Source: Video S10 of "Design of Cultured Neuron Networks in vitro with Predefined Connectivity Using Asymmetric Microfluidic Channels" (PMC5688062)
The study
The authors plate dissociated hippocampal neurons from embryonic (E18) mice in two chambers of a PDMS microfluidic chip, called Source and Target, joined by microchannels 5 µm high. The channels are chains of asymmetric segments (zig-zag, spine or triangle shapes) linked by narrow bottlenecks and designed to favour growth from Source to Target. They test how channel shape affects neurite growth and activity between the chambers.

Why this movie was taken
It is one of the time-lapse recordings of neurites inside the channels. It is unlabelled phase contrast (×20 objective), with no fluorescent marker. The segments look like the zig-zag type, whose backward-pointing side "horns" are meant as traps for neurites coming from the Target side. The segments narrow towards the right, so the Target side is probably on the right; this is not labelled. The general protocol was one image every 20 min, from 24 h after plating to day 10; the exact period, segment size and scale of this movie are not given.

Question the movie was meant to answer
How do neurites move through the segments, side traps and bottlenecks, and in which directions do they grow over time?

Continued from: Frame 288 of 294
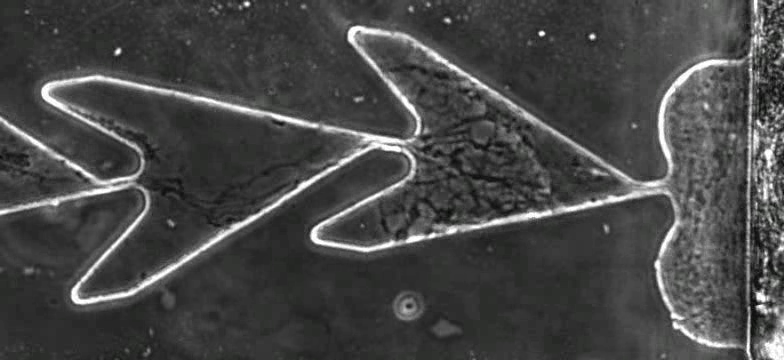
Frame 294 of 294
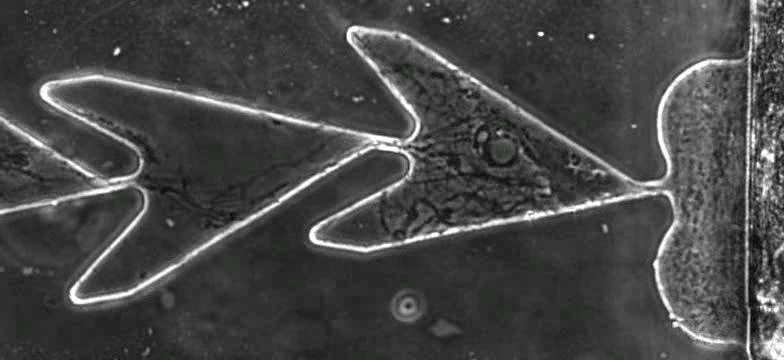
The thin sheet in the first segment is rearranging around a smooth, round body. A pale patch there rounds up and gains a dark border by mid-interval. In the last two steps the body shifts about its own width toward the vestibule, leaving a smaller round profile behind it, while the upper scalloped margin breaks up beside it and the lower part stays put. The body could be a nucleus or vacuole in a contracting cell. Its pale interior and movement make a simple hole in the sheet less likely, but no division is visible. Near the vestibule, the remnant becomes brighter and more branched, so it was not simply disappearing, as I suggested.

Neurites from the probable Source keep their route along the second segment to the bottleneck, though their finest strands look fainter at the end. That segment's lower horn remains empty, and the Target process still sits on the lip and inner wall of the upper horn without having entered the far bottleneck. Strands still fan from the first bottleneck into the first segment; that some are Source neurites is probable from their timing, but not proven when the recording ends.

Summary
Frame times are unknown; at the protocol's 20 min per frame, the movie would span about 98 h. Hippocampal neurites advance by growth cones: actin-rich tips explore, while microtubules probably stabilise the shafts behind. Walls and bottlenecks therefore bias their route. A probable Target neurite was already in the first segment's tip at frame 1; it ran along the upper wall by frame 10 and largely withdrew by frame 17. Branches then held near the lower wall by frame 42 and advanced by frame 56 (~18 h). Another neurite followed the upper wall into a horn (frames 75–90) and stalled. By frame 151 (~50 h), branches had bridged the open floor to the next bottleneck. A Target neurite emerged beyond it at about frame 157, paused, then ran the upper wall into the second horn in frames 172–178 (~58 h). A tip reappeared at the blind end at frame 206 and followed the inner wall to the lip by frame 214 (~71 h), where it stayed. A probable Source neurite left the far bottleneck at frames 227–230 (~76 h), grew straight to the lower wall, then along it, reaching the first bottleneck by about frame 256 (~85 h). Meanwhile the vestibule mesh became finer, and a thin sheet in the first segment parted, retracted and rearranged around a round body by frame 294.

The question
The movie largely answers this for one channel. Neurites followed walls, crossed open floor by straight growth or branching, paused at bottleneck mouths and inside horns, and extended in both directions. Target neurites entered upper horns in both segments. The first trap delayed growth, but side branches reached the next bottleneck. The second turned a neurite around: it left the blind end but stopped on the lip and was not seen entering the far bottleneck by frame 294. The probable Source neurite was guided by the opposite wall straight to the bottleneck in about 27 frames, avoiding the lower horn. A new process inside the first segment within about two frames of its arrival makes crossing probable, not proven. Only the mouth of the first segment's lower horn was entered, and the second's stayed empty. Origins are inferred from path and timing, and one channel cannot establish overall directional selectivity.

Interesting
First, the second horn seems to work by redirection and delay, not by slow growth. The Target tip ran about 230 pixels of wall in five frames, several times the Source neurite's average pace, then stayed out of sight for roughly 28 frames before leaving along the inner wall. Elsewhere axons follow edges and avoid turns above 90 degrees (PMC11497309), so the tight turn may set the delay. Confidence is high for the path and moderate that one neurite made it all; labelled tips in horns of different end radius would test it.

Second, escape from the first segment involved side branches, and strands bridging two neurite groups (frame 151). Branching or neurite-to-neurite adhesion may therefore limit trap performance. Confidence is moderate for branching and low for adhesion; sparse two-colour labelling with microtubule imaging, and blocking L1 or NCAM, would test both.

Third, a thin sheet with a scalloped margin was recognisable in the first segment from about frame 207, opened a gap as dark as empty floor by frames 232–236, and held a mobile round body at the end. A flat, perhaps glial, cell may have entered or spread there. Confidence is moderate for cellular material and low for its type; live nuclear dye followed by GFAP, βIII-tubulin and MAP2 staining would identify it.

